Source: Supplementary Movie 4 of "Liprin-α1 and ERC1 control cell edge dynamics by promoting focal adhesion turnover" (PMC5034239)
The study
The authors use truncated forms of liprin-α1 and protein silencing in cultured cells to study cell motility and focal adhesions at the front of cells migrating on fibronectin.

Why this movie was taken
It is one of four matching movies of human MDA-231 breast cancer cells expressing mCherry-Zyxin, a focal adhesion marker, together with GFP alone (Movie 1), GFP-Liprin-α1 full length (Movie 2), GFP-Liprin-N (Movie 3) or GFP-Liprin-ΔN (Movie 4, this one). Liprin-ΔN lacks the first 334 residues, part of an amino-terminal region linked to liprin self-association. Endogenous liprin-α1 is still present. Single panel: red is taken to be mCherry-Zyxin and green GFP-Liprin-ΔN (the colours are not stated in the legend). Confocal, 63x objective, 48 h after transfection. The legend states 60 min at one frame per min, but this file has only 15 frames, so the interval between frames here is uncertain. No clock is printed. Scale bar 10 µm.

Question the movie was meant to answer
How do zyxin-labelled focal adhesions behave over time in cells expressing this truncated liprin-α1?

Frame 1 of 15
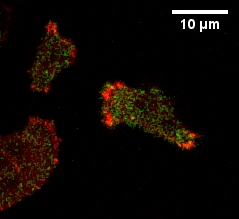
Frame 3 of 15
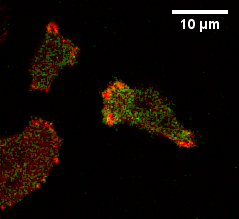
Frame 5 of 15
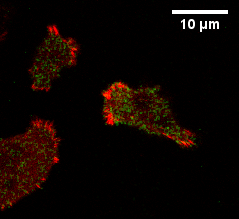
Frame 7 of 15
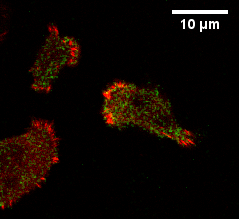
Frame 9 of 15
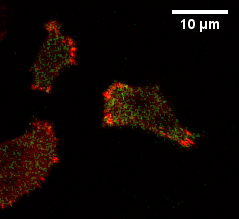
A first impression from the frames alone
Zyxin adhesions persist unusually long in Liprin-ΔN cells. Frames: the central cell's corner clusters, the smaller cell's lobe row and the larger cell's strongest rim contact stay almost in place throughout. The earlier summary recorded bright-zyxin overlap over eight frames of about 0.3-0.5 here, against about 0.1-0.2 in single cells of the other movies. Inference: the truncated protein may interfere with endogenous liprin-α1 in adhesion turnover. The cells are few and the frame interval is uncertain, so causation is open.

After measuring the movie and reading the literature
Adhesions last longer with truncated liprin, already reported
In this movie, attachment sites of cancer cells making a shortened liprin-α1 keep their place longer than in three matching movies, clearly in two of three cells, but the cell edges there also move less, and the source paper already reports and plots the longer lifespan.

Crawling cells build attachment sites at their edge and take them apart again. The first reader noted that zyxin-marked sites seemed to stay unusually long in cells making liprin-α1 without its first 334 residues (ΔN).

Two things speak against the broad form of that claim. First, by tracking, only 2 of 3 ΔN cells stand out: 9/10 and 8/13 early sites were still followed at frame 13, but 8/18 in the large cell, against 35% in each other movie; the large cell's median track (5 frames) is shorter than GFP's (6.5). Second, persistence follows how little the local edge moves. Over 24 lobes the rank correlation is -0.85, and the quietest lobes are alike: ΔN 0.47, full length 0.50, Liprin-N 0.46. Nine of 12 ΔN lobes lie in a range of edge motion with no comparison lobe, so a full match is not possible here.

The narrower claim holds. Comparing each cell's brightest zyxin pixels eight frames apart, 3 of 3 ΔN cells (0.35, 0.53, 0.31) exceed 3 of 3 comparison cells (0.14, 0.11, 0.23). Mask size, noise, clipping, blur and shifting do not undo it, and drift and bleaching are small in the ΔN file. All three ΔN cells share one field. By lag 14 the large cell no longer differs from Liprin-N.

The paper already reports this. It says either mutant made adhesions more static, citing these movies, and plots lifespans of roughly 37 min (GFP), 24 (full length), 47 (Liprin-N) and 44 (ΔN), read by eye from Fig. 4g. Its GFP-to-ΔN difference is smaller than the movie gap, and it ranks Liprin-N as the more static, unlike these movies. The Fig. 4f example looks like this movie's central cell, rotated, so the movie is probably an illustration and not independent support; if so, the two scale bars differ about twofold.

What is seen is persistence together with quiet edges. Cause and mechanism are untested. The first reader's interference with endogenous liprin-α1 is a possibility the authors raise; for ΔN they favour failure to form oligomers. Fig. S1 shows ΔN with endogenous liprin-α1 silenced, but only for speed.

Verdict: a real, narrower observation that restates the source paper, with nothing new on persistence. Lifetimes in many independent cells, matched for edge motion and expression, with and without endogenous liprin-α1, would separate the explanations.

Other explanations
1) Quiet edges: adhesions last because these lobes barely move. For: overlap follows edge change across lobes (Spearman -0.85) and quiet lobes are alike in ΔN, full length and N. Against: two central-cell lobes reach 0.58-0.67 at edge change 1.1-1.3, and counting only pixels still inside the cell gives ΔN 0.51, 0.69, 0.49 against GFP 0.24, full length 0.19, N 0.44, though N is close. Edge motion and adhesion turnover depend on each other, so this may be the same biology, not a separate cause. Contributes: 0.6. Note the paper finds lamellipodial persistence unchanged with ΔN and speed mildly lower. 
2) Choice of an illustrative or ordinary-variant field: the central cell looks like the one in Fig. 4f (by eye). The movie gap exceeds the roughly 20% in the paper's GFP-to-ΔN means. Contributes: 0.6. 
3) Unequal frame intervals: all four files have 15 frames and one legend rate, but no clock, so untestable (0.1). 
4) Cell size: same-size lobes and fixed-pixel masks keep the cell-level order; unlikely as a measuring effect (0.1), though biology of small cells is not excluded. 
5) Noise, drift, saturation, scaling: tested and rejected (0.03). Rivals may act together, so these do not sum to one.

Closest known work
PMC5034239 (opened): nearest, the source itself; same cells, marker, constructs and conclusion, with many more adhesions and statistics. It also cites earlier work that silencing liprin-α1 lengthens, and overexpressing liprin-α1 or ERC1 shortens, adhesion lifespan; those papers were not opened. PMC9519923 (opened in passages): liprin-α1 N-terminus binds B56γ-PP2A; liprin-α1 levels affect adhesions; point mutants, not ΔN lifetimes. PMC12668518 (opened in passages): phosphorylation mutants and spreading; no ΔN lifetimes in those passages. PMC10337942 (not opened, abstract opening only): blocking ERC1-LL5β binding to perturb motility. Left as new: nothing on persistence; only the small caution that, across lobes in these four movies, persistence tracks edge motion.

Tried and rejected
Rejected as explanations: drift, bleaching, saturation, duplicated frames; mask size, noise, clipping, blur; rigid shift. The 9.3 px shift reported for the GFP movie was not used as a correction, since the cell visibly stays put. Not rejected: edge motion. A residual above the comparison cells' edge-overlap line was computed (10 of 12 ΔN lobes positive) but not relied on, because the line is clearly curved and few comparison lobes lie in that range. Estimating the interval from survival fractions was dropped because tracking breaks bias it. Pixel matching to Fig. 4f was impossible, as no figure file is available to the script.

